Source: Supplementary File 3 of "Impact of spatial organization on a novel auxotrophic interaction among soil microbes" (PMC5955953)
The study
The authors grow the plant-root fungus Serendipita indica and the soil bacterium Bacillus subtilis, alone and together, on defined media with or without the vitamin thiamine, and examine how each affects the other and whether their spacing and timing matter.

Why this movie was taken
It is one of two time-lapse files (3 and 4) cited for growth of the two species on one agar plate. Fungal spores and bacteria were inoculated as separate small drops on agar, at 30 °C. The matching figure uses thiamine-free medium with ammonium; the file's own caption does not state the medium, or how it differs from File 4. Transmitted-light greyscale, x4 objective, no fluorescent marker. The long strip appears to be adjacent fields of view joined side by side, a cross-section through both inoculation points. In the paper's plates the fungus is on the left and the bacterium on the right; nothing in the frames labels them. Printed clock 00:00 to 31:00 (read as hours:minutes), 187 frames, so about 10 min apart (Methods say 1 h). Scale bar 1 mm.

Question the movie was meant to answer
How does growth of each species change over time, and does fungal growth differ with position relative to the bacterium?

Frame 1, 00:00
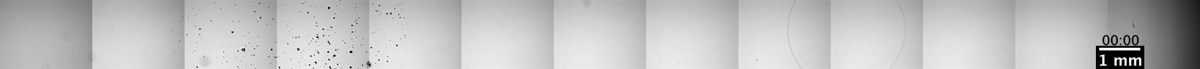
The system is two soil microbes sharing one agar surface and communicating only through what diffuses between them. Serendipita indica, a root-colonising fungus, starts from thick-walled spores that must germinate, then extend hyphae at their tips and branch into a mycelium. Bacillus subtilis divides by fission and spreads as a colony. Other work indicates that S. indica cannot make its own thiamine, the precursor of the cofactor for pyruvate dehydrogenase and other central carbon enzymes, and can receive it from B. subtilis (PMC11440039). If this plate lacks thiamine, which the file does not confirm, the fungus would depend on leaked bacterial vitamin. Bacillus can also harm it: most B. subtilis strains in another survey reduced S. indica growth on plates (PMC6930893). Distance and timing could therefore decide between help and harm.

At 00:00 neither partner shows growth. The spores lie as dark, scattered specks across a patch about 5.5 mm wide; many are too large for single spores and are probably clumps. They lie about twice as thickly at the margin facing the bacteria as at the far margin. No hyphae are visible. About 9 mm from the patch edge, a faint ring about 2.8 mm across probably marks the bacterial drop; its cells are too small and sparse to resolve here. The agar between them, and beyond the ring in the close-up, is bare, giving a clean baseline for seeing where hyphae emerge first.

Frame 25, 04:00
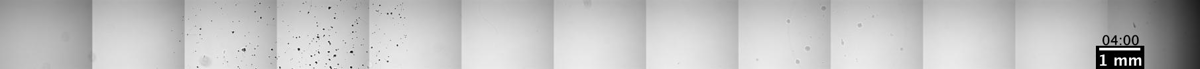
Both partners have begun to grow. The bacterial ring faded over the first two hours or so to a bare trace, probably as the agar absorbed the drop's liquid. From about 02:20, separate specks appeared inside its former outline and enlarged, the biggest reaching roughly 0.1 mm by 04:00. Growth confined to that footprint supports its being the Bacillus drop, and the scattered specks are probably microcolonies, each founded by a cell or small clump too small to see earlier. Visibility came late because repeated fission must first build enough cells to scatter light, so division probably started well before 02:20.

The fungal spores have kept their positions, and some have already germinated: by about 03:20-04:00 a few short, faint hyphae leave individual spores, on both the bacterial and the far side of the patch. The nearest microcolony is still about 9 mm away. With so few bacteria at that distance, any exported vitamin or antifungal compound has probably had little effect, so the spores most likely start on their own reserves.

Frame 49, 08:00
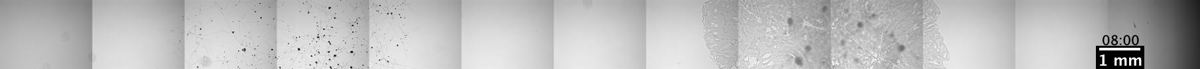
The bacteria switch from building compact mounds to spreading across the agar. Until 05:20 the microcolonies' area doubled about every half hour, as fission would produce. By 06:00 the largest had widened two- to threefold in 40 minutes, with paler, lobed margins around a small dense core, so cells were leaving the mounds for a thin sheet faster than growth alone readily explains. This suggests collective surface motility, either swarming, which in other work needs flagella and the surfactant surfactin (PMC4616241), or flagellum-independent sliding (PMC1501027); neither flagella nor surfactant is resolved. The sheets had largely merged by 06:40, leaving the founding cores in place, and the colony now spans nearly 6 mm, well beyond the original drop. Its edges advance at roughly 0.4-0.8 mm per hour.

Germination spreads through the fungal patch: hyphae radiate from many spores by 05:00-06:00 and by 08:00 the first extend past its edge on both sides, with no obvious bias toward the bacteria. Almost 7 mm of clear agar still separates the partners, and hyphae were emerging before the bacteria began to spread. Stored spore reserves could fuel this first growth, so it does not yet demonstrate bacterial help.

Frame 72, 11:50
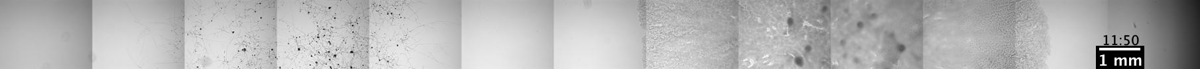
The fungus is now building a mycelium: hyphae lengthen and branch among the spores. Tip growth has carried the leading hyphae a little over 1 mm beyond the patch on both the bacterial and the far side, and in the first millimetre outside the spores the two sides carry nearly similar hyphal cover, so no side is clearly favoured. About 4-4.5 mm of clear agar still separates the partners; diffusible help or harm is possible, but this near-symmetry gives no clear sign of it yet.

The bacterial sheet, now about 10 mm wide, advances by lobes that bulge ahead, curl around bare agar and fuse; the enclosed gaps then largely fill as cells move in and divide. This favours collective surface movement. The edge away from the fungus averages about 0.65 mm per hour, against 0.4 on the facing side, and both slow somewhat. Uneven agar moisture could explain that difference as easily as fungal influence. The older sheet blurs abruptly in parts because focus jumps, so its blur is no evidence of thickening.

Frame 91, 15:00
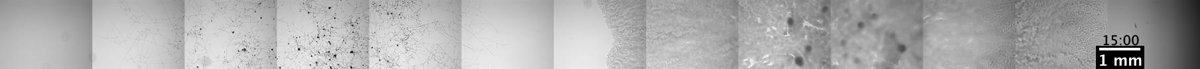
The fungus has moved from outgrowth around the spores to exploring bare agar, and its branching begins to favour the bacterial side. Individual hyphae leave the branching zone as sparse, fairly straight leaders, and those facing the bacteria have gained about 1 mm, somewhat more than those on the far side. Behind them, branching thickens the mycelium: from about 13:30 the facing side pulls ahead, and hyphal cover in the first millimetre outside the spores is now roughly three times that on the far side, up from near-equality at 11:50. This could be local stimulation by a bacterial vitamin or other nutrient. The facing margin also carries about twice as many spores, which could account for part of it. The leaders show no clear turning or stalling, so any bacterial antifungal is not yet stopping them.

The bacterial sheet still spreads by lobes, and its thin margin becomes coarser as cells probably accumulate behind it. Its fungus-facing edge has slowed to roughly 0.3 mm per hour, while the opposite edge averages about 0.45. Drying agar or nutrient depletion could slow spreading; fungal influence is unproven. Both partners are closing the gap, now about 2-2.5 mm, which shortens diffusion paths before contact.

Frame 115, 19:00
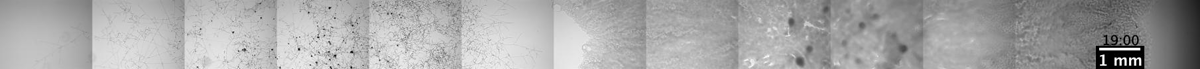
The bacterial sheet now slows on both sides while the fungus fills in behind its explorers. The far bacterial edge advances only about 0.25 mm per hour. The fungus-facing edge becomes oblique, one part gaining about 1 mm and the other perhaps 0.6 mm. Slowing away from the fungus too favours drying or nutrient depletion over fungal inhibition as the main cause. Ridges that form near the far edge by 15:40-16:20 then stay in place as cells spread past, so the older sheet is probably settling, perhaps with extracellular matrix.

In the fungus, branching now replaces exploration on the bacterial side. A dense mesh forms there, with three to four times the hyphal cover of the far side just outside the spores. The longest facing leader, however, stops at about 17:40 with roughly 1 mm of bare agar ahead of it and puts out side branches instead. Far-side leaders keep travelling, gaining nearly 2 mm while their mycelium stays sparse. The contrast would fit a bacterial nutrient that promotes branching, but the stalled tip could also mark a first, short-range inhibition or local depletion. Bare agar narrows to roughly 0.5-1.5 mm, with no contact resolved.

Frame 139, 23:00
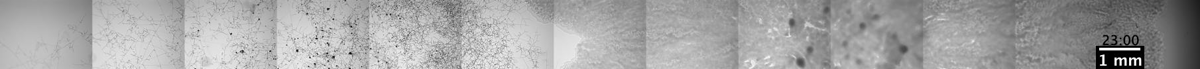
The fungus now invests mainly in branching on its bacterial side, while bacterial spreading nearly stalls. Facing the bacteria, hyphae fill the spaces between earlier leaders and the dense mesh moves forward by well over 1 mm, but the tips ahead of it hardly advance: the leader that stopped earlier gains only about 0.1 mm, its neighbours not much more. On the far side the mycelium stays sparse, yet its leaders extend almost 1 mm more, reach the end of the imaged strip and keep branching. The near-equal outgrowth at 11:50 argues against uneven spore placement as the whole explanation of the denser facing side, though the extra spores there may contribute. Bacterial thiamine or another diffusible nutrient probably favours branching on this side, but the movie cannot identify it.

The bacterial sheet gains about 0.6 mm through one fungus-facing lobe, mostly before 21:00, and about 0.4 mm through another lower down; the notch between them moves little. The far edge slows to below 0.1 mm per hour, again favouring drying or nutrient depletion over a fungal block. The gap is now about 0.5 mm or less in places, with contact unresolved. After about 21:00 the tip of the larger lobe starts to darken, the first sign that cells are piling up at the facing margin. Hyphae thicken this close to the colony, so antifungals do not prevent branching there, although slow tips leave mild inhibition possible.

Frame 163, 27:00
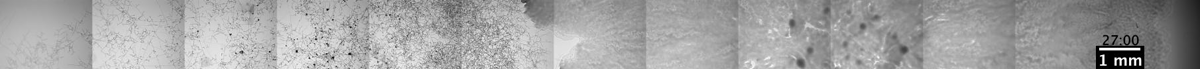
The fungus fills most of the remaining agar with branches while the bacterial margin facing it shifts from spreading to thickening. New hyphae close the spaces between the last leaders, and the dense mesh moves toward the colony without retreating. Along the upper part of the larger lobe, hyphae now reach or nearly reach the bacteria, though overlap cannot be resolved. Lower down, the foremost tips still barely advance, so a clearer strip remains in front of them. That strip could reflect weak local inhibition or local depletion, but it is also simply the last agar to be colonised.

The larger lobe gains only about 0.1 mm in four hours while becoming steadily darker and sharper-edged, probably because cells keep dividing and accumulate with matrix, as in biofilm formation. Its margin turns ragged nearest the mesh from about 24:00, so hyphae may be obstructing or guiding bacteria there. The lower facing edge also darkens from about 24:00-25:00, although hyphae are still roughly 0.3 mm short of it, so thickening does not seem to require contact. The older sheet does not darken.

On the fungus's far side, hyphae branch more slowly and cover less agar, so the growth advantage near the bacteria persists. This fits a diffusible benefit outweighing any antifungal effect, without identifying thiamine. The bacterial cores appear sharper from 25:20 because of refocusing.

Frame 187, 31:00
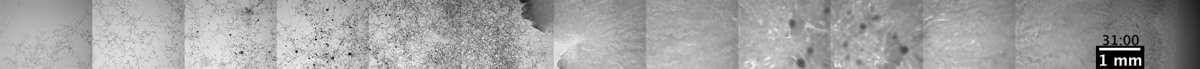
The two partners now face each other along a nearly fixed border: the fungus keeps thickening its mesh up to it, while the bacteria build biomass rather than advance. Hyphae add branches behind the foremost tips, but a clear strip of about 0.2 mm persists lower down, where those tips have moved only about 0.2 mm since 17:40. The thick mesh beside it argues against strong inhibition; mild, short-range inhibition or exhausted agar remains possible.

The upper bacterial lobe gains less than about 0.1 mm. Its margin keeps darkening and becomes scalloped where hyphae abut it, suggesting that they locally obstruct bacterial spreading. The lower edge, still short of the hyphae, continues to darken too, whereas the older sheet and the far margin do not, so cells and probably matrix accumulate specifically on the fungus-facing side. The opaque colony would hide any hyphae entering it.

Far-side hyphae remain much sparser but go on branching; in the outermost stretch their cover rises by about half in these four hours. Over 31 hours, early fungal outgrowth was similar on both sides, then branching became much denser near the bacteria. A diffusible bacterial benefit, perhaps thiamine, fits that order, but proving it needs a fungus-alone control on the same medium and a thiamine-supplemented plate.

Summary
S. indica* grows by extending hyphal tips and branching, while *B. subtilis* divides and spreads over the agar; until they meet, only diffusible compounds could link them. Bacterial microcolonies appeared from about 02:20 inside the drop's footprint, and the first short hyphae left spores at about 03:20-04:00, with some 9 mm of agar between the partners. Between about 05:20 and 06:40 the bacteria switched from compact mounds to a thin merging sheet, probably by collective motility, and left their founding cores in place. By 11:50 hyphae extended similarly on both sides of the patch. From about 13:30 branching favoured the bacterial side, reaching roughly three times the far-side cover by 15:00, while the bacterial edges slowed. The longest facing leader stopped at about 17:40, some 1 mm short of the colony, and the mesh filled in behind it; far-side leaders kept travelling but stayed sparse. From about 21:00 to 31:00 the facing bacterial margin thickened almost in place. Known thiamine dependence of the fungus (PMC11440039) could explain the uneven branching, but the movie shows no molecule.

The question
Partly answered. The time courses are clear: both species become visible at about 02:20-04:00; the bacteria spread fastest at about 06:00-12:00, then slow, whereas the fungus keeps branching to the end. Fungal growth does come to differ with position. Germination and early outgrowth show no clear bias (04:00-11:50), a threefold difference in branching is present by 15:00, and the mycelium stays denser toward the bacteria to 31:00, although the far side slowly fills. No broad inhibition zone forms, but the foremost facing tips stall and a narrow clear strip persists. A companion movie (Supplementary File 4, medium not stated here) shows the same early bacterial spread with dense mycelium on both sides of the patch, so a sparse far side is not inevitable. If that plate contained thiamine, which is a guess, the contrast would support vitamin supply as the limit here. The cause stays open, because this is one plate with an uncertain medium, about twice as many spores at the facing margin, species identified by layout and growth form, and no confirmed fungus-alone or thiamine-supplemented control.

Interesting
First, position affects branching and reach in opposite ways. Far-side leaders go on exploring while branching sparsely, as if poorly fed; facing hyphae branch densely while their leaders stall short of the colony. Better feeding could favour branching over exploration, or a benefit could combine with short-range inhibition; most *B. subtilis* strains in one survey reduced *S. indica* growth on plates (PMC6930893). I am moderately confident of the pattern, less of the cause. Tracing tips and branch points on plates with and without thiamine, bacteria or antifungal mutants would separate these.

Second, the bacterial margin facing the fungus darkens strongly while the older sheet and the far margin do not. It becomes scalloped where it meets hyphae, so contact may obstruct spreading, but a part still about 0.3 mm from hyphae darkens too. A diffusible fungal signal or nutrient, or the stalled edge itself, could therefore promote growth in place. Confidence is low to moderate. Matrix-gene reporters, matrix mutants and an inert barrier in place of the fungus would help.

Third, the bacteria slow to near standstill on both sides, including away from the fungus. Drying or nutrient depletion probably contributes, with moderate confidence. Bacteria-alone plates at controlled humidity and nutrient levels would test this; flagellar and surfactin mutants would show whether the earlier spreading was swarming or sliding.

